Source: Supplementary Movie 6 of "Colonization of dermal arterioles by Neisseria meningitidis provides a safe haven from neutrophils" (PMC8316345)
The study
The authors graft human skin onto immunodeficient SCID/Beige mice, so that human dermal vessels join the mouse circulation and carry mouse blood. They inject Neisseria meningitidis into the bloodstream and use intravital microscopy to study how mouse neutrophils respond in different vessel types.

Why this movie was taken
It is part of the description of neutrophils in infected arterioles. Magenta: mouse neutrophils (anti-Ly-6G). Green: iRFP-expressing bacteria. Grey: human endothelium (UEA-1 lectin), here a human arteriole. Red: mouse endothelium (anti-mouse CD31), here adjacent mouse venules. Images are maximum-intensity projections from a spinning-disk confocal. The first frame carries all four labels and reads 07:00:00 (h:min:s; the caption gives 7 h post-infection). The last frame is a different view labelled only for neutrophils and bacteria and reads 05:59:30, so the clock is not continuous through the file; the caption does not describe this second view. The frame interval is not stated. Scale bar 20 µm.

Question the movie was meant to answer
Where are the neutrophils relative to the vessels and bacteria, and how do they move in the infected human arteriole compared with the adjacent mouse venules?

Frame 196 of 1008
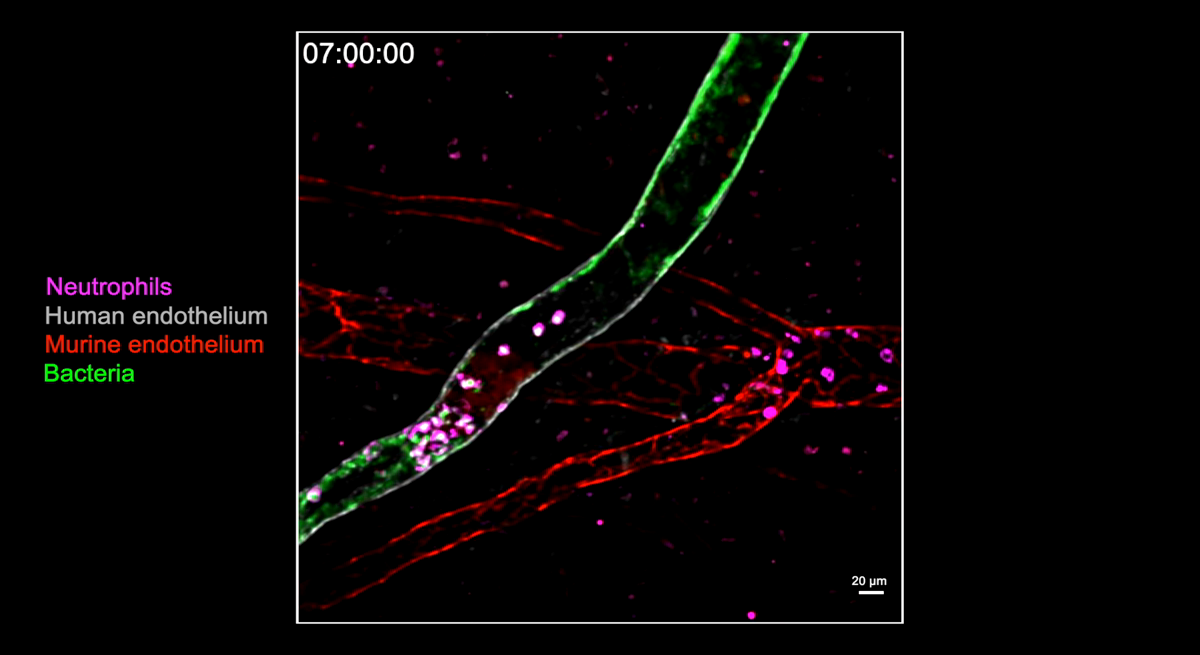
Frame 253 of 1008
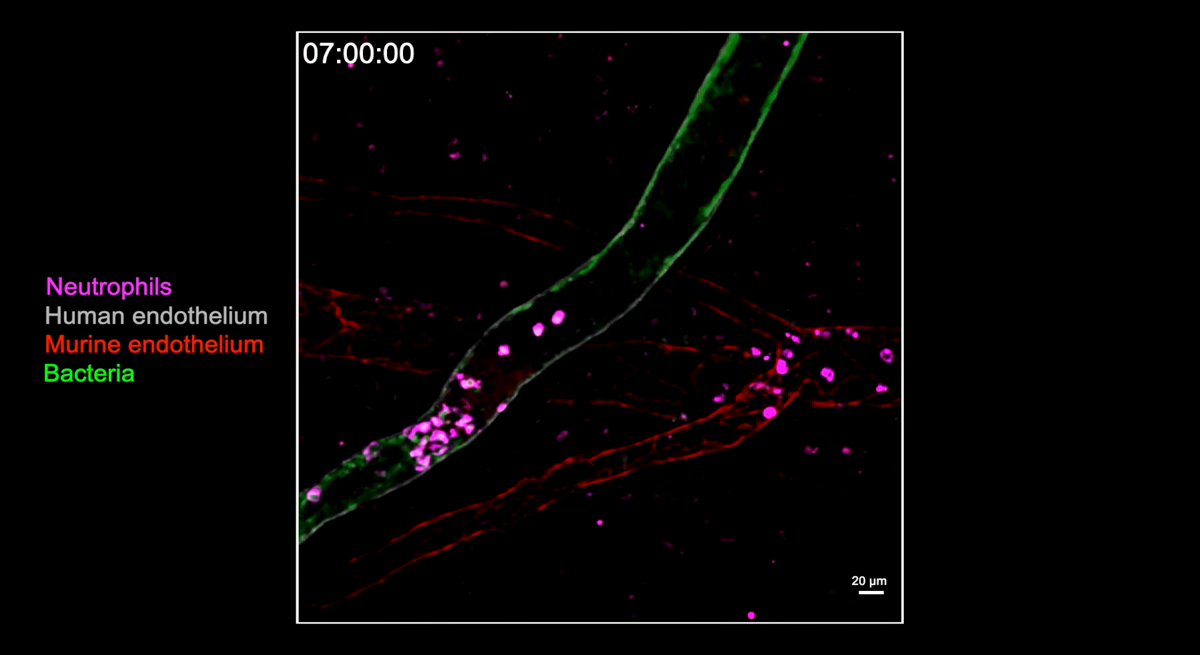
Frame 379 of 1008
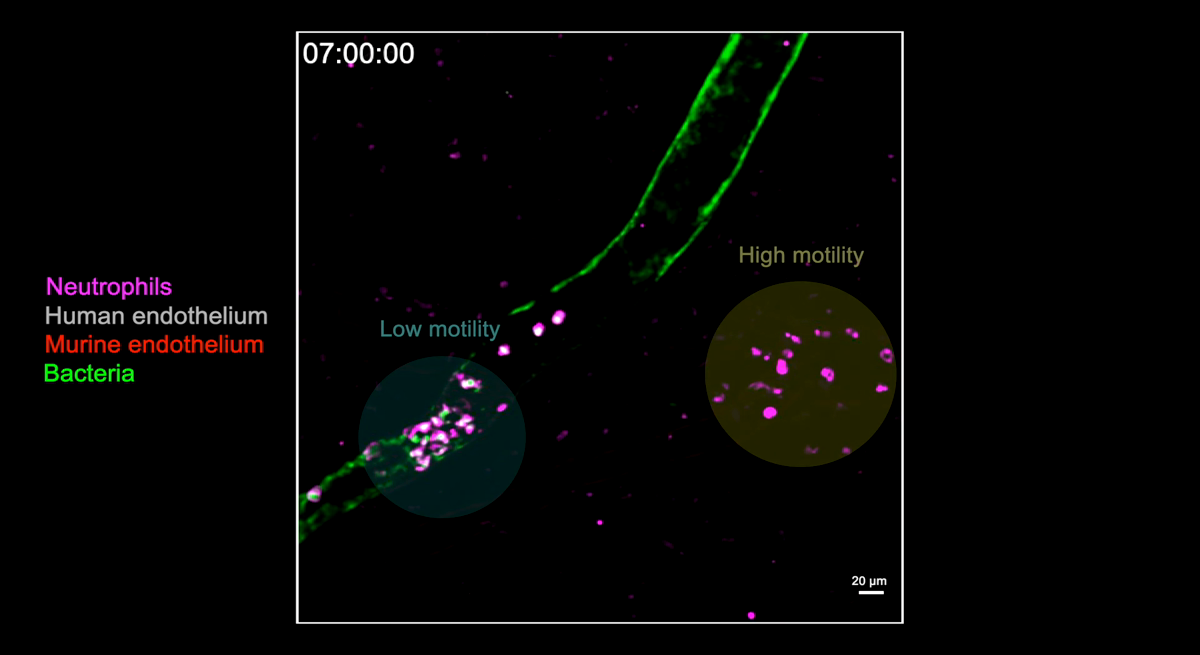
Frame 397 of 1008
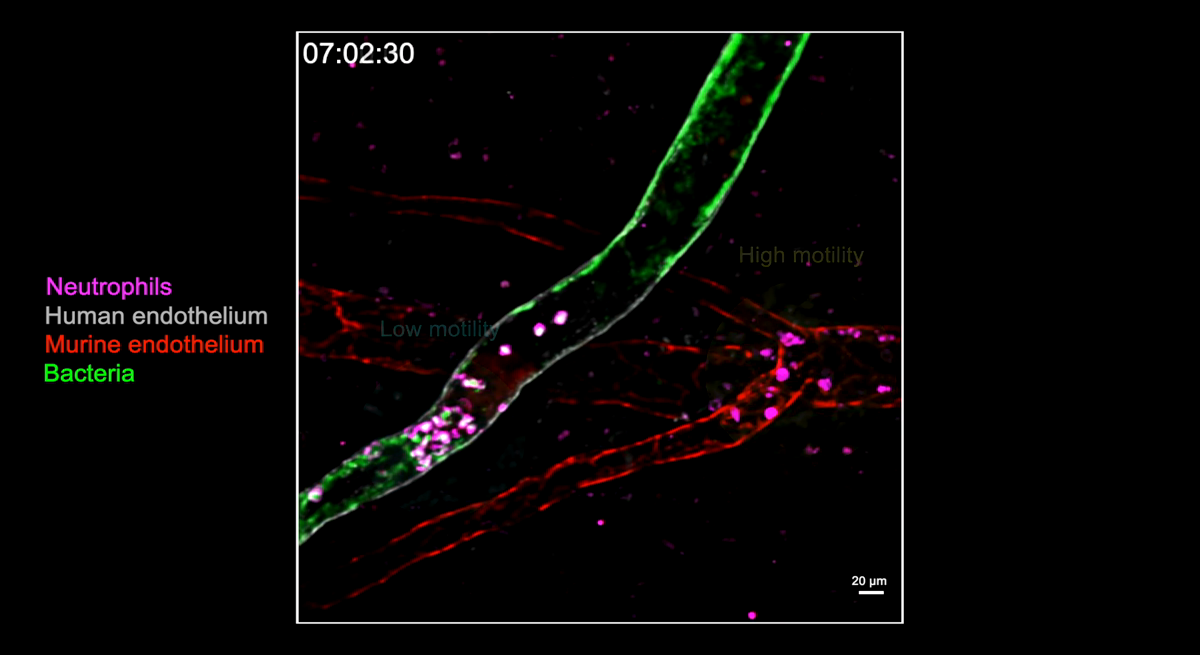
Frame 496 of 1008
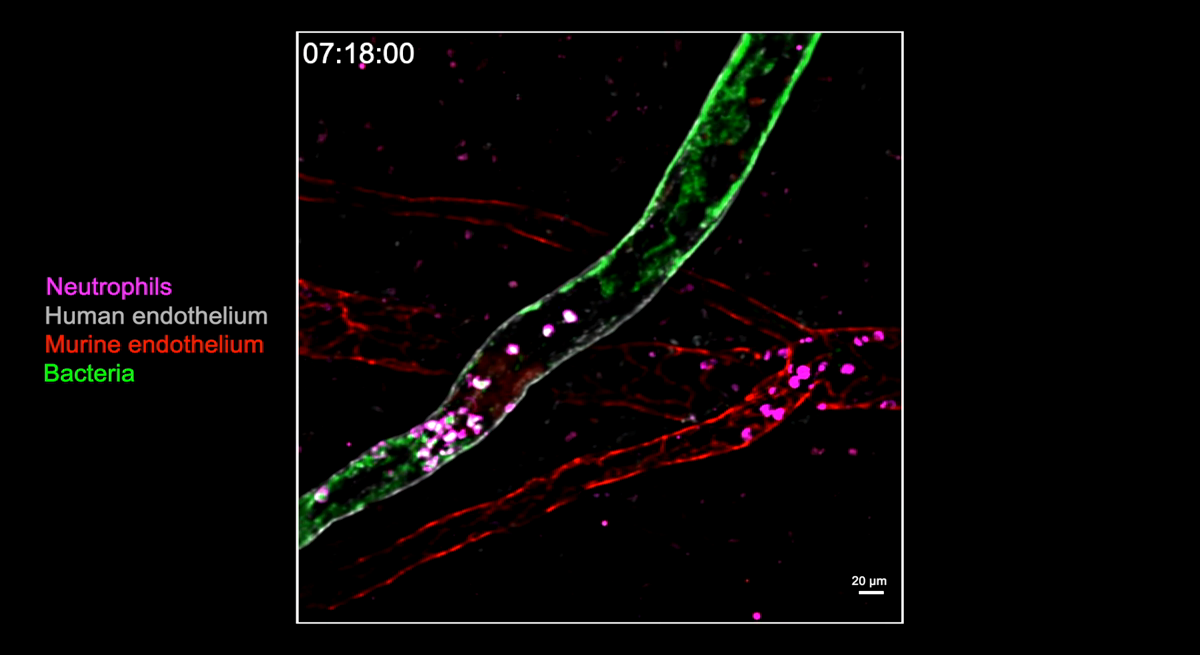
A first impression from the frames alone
Diffuse mouse CD31 patch inside the human arteriole, beside the held neutrophils. Seen: a hazy CD31 signal stays within the arteriole outline next to the cluster throughout, with no wall-like lines of the kind seen in the mouse venules. Known: mouse platelets carry CD31, and platelet aggregates are reported in these grafts. Inference: it may be a platelet thrombus that captures or traps neutrophils, which would explain both where they sit and why they do not move. A mouse vessel lying above or below, or chimeric endothelium, could look similar.

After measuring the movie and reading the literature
A still, mouse-CD31-coloured patch beside the stalled neutrophils
In one infected human arteriole carrying mouse blood, a stationary patch in the colour of a mouse vessel and platelet protein spans the channel beside packed neutrophils; it may be a clot, but no test in this movie can prove that.

What cannot be settled comes first: this movie has no depth, no platelet or fibrin label and no unlabelled control, and the patch occurs in one arteriole. Whether it is a clot, and whether it holds neutrophils, are untested.

The patch itself is real. At the bend of the infected human arteriole, mouse-CD31-coloured signal fills most of the vessel width for about 90 pixels, at 22-31 grey levels against roughly 1 in the lumen away from the patch and cluster. Its sharp upper front stays within 4 pixels in 7 of 7 sampled frames, and its texture remains correlated at 0.84-0.90 after drift is removed. This looks like stationary material, not flowing blood.

Packed neutrophils lie at its lower side, between it and a bacteria-lined segment. Luminal bacteria are sparse along the patch, but the sparse stretch also runs about 80 pixels past it and some bacteria remain on the upper wall. The paper describes these cells as entrapped in bacterial aggregates, and its figure of this arteriole omits CD31.

A clot of mouse platelets and other blood cells is my best reading, at about 50%. Labelled anti-mouse CD31 was injected into the blood, and such antibody shows thrombi in living mice. The same graft model had mild thrombosis in 3 of 5 mice at 6 h, with platelets and fibrin, near to and away from bacteria.

Several results speak against it. The other infected movie with CD31 has no such signal (0 of 1). A clean part of the patch drifted more like nearby mouse vessels than like the arteriole, although the whole patch did the reverse. Human lectin dips on the upper wall beside the patch, and a bright streak follows the lower wall, as chimeric lining might.

A crossing mouse vessel does meet this bend. It is less likely, because its interior reads 3.5-8 against 35, and 41% of the patch lies off its hand-drawn path. One other crossing vessel leaves no luminal red. Yet another mouse venule interior reached 15, so this is not decisive. Autofluorescence of packed red cells is also open.

Neutrophils in lumen without the red signal also barely move (one measured, others by eye), so the patch is not needed to explain stillness. The paper already says that coagulation, bacteria and red cells stop flow. What remains is one candidate live view of a known event, in an undescribed position. Depth slices with CD42b and fibrin labels would decide its nature.

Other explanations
1. Mouse vessel crossing above or below (about 0.17). For: a wide mouse vessel meets the bend from both sides, and the clean sub-box drift above. Against: that vessel's interior reads 3.5-8.3 against 35 in the patch, though another mouse venule interior box reads 15; 41% of patch pixels fall below its hand-drawn lower wall while the upper band in the lumen reads 0.8; 1 of 1 other crossing mouse vessel gives no luminal red (0.1-0.7). Whole-patch drift (dy -1.2) is nearer the arteriole (-0.9) than the crossing vessel (+1.1, +2.0), contradicting the sub-box (0.0): the drift test is inconclusive.
2. Mouse endothelium replacing or lining human endothelium, or sloughed mouse cells (about 0.13). For: chimeric vessels exist (Movie 2; Supplementary Fig. 4 legend), bright streak along the lower wall, UEA-1 dip on the upper wall. Against: UEA-1 averages remain 104-150 along the patch and the red fills the width rather than drawing wall lines.
3. Autofluorescence of packed red cells or debris, or trapped antibody (about 0.2). Congestion is common here; the supplement marks tissue autofluorescence in another image. Not excluded.
4. Bleed-through from bacteria or neutrophils: unlikely as the main source, because the red peak lies where green and magenta are lower than in the cluster.

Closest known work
Nearest: PMC3554624 (opened): same graft model, 6 h, mild thrombosis in 3 of 5 mice, confirmed by fibrin and platelet (CD42b) staining, near to and distal from bacteria. What is left as new: only a live view of a candidate clot in one arteriole, beside packed neutrophils.
PMC8431756 (passages opened): injected anti-mouse CD31 shows laser-induced thrombi; no infection.
PMC8316345 (source, opened): coagulation stated generally, patch not described in what I read.
PMC5908201 (search abstract only) and PMC7909687 (search abstract only): meningococcal thrombosis and coagulation; not opened.

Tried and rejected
Drift of patch against arteriole and mouse vessels: common drift of 10-15 px, small differences depend on the box, so inconclusive (first version crashed). Whitening of the patch: G and B rise 2-4 levels while a wall-brightness percentile also rises, not interpreted. Growth: front does not advance. Coincidence of bacteria loss with the patch: rejected as exact, since the poor stretch extends beyond it. Automatic scale bar failed.

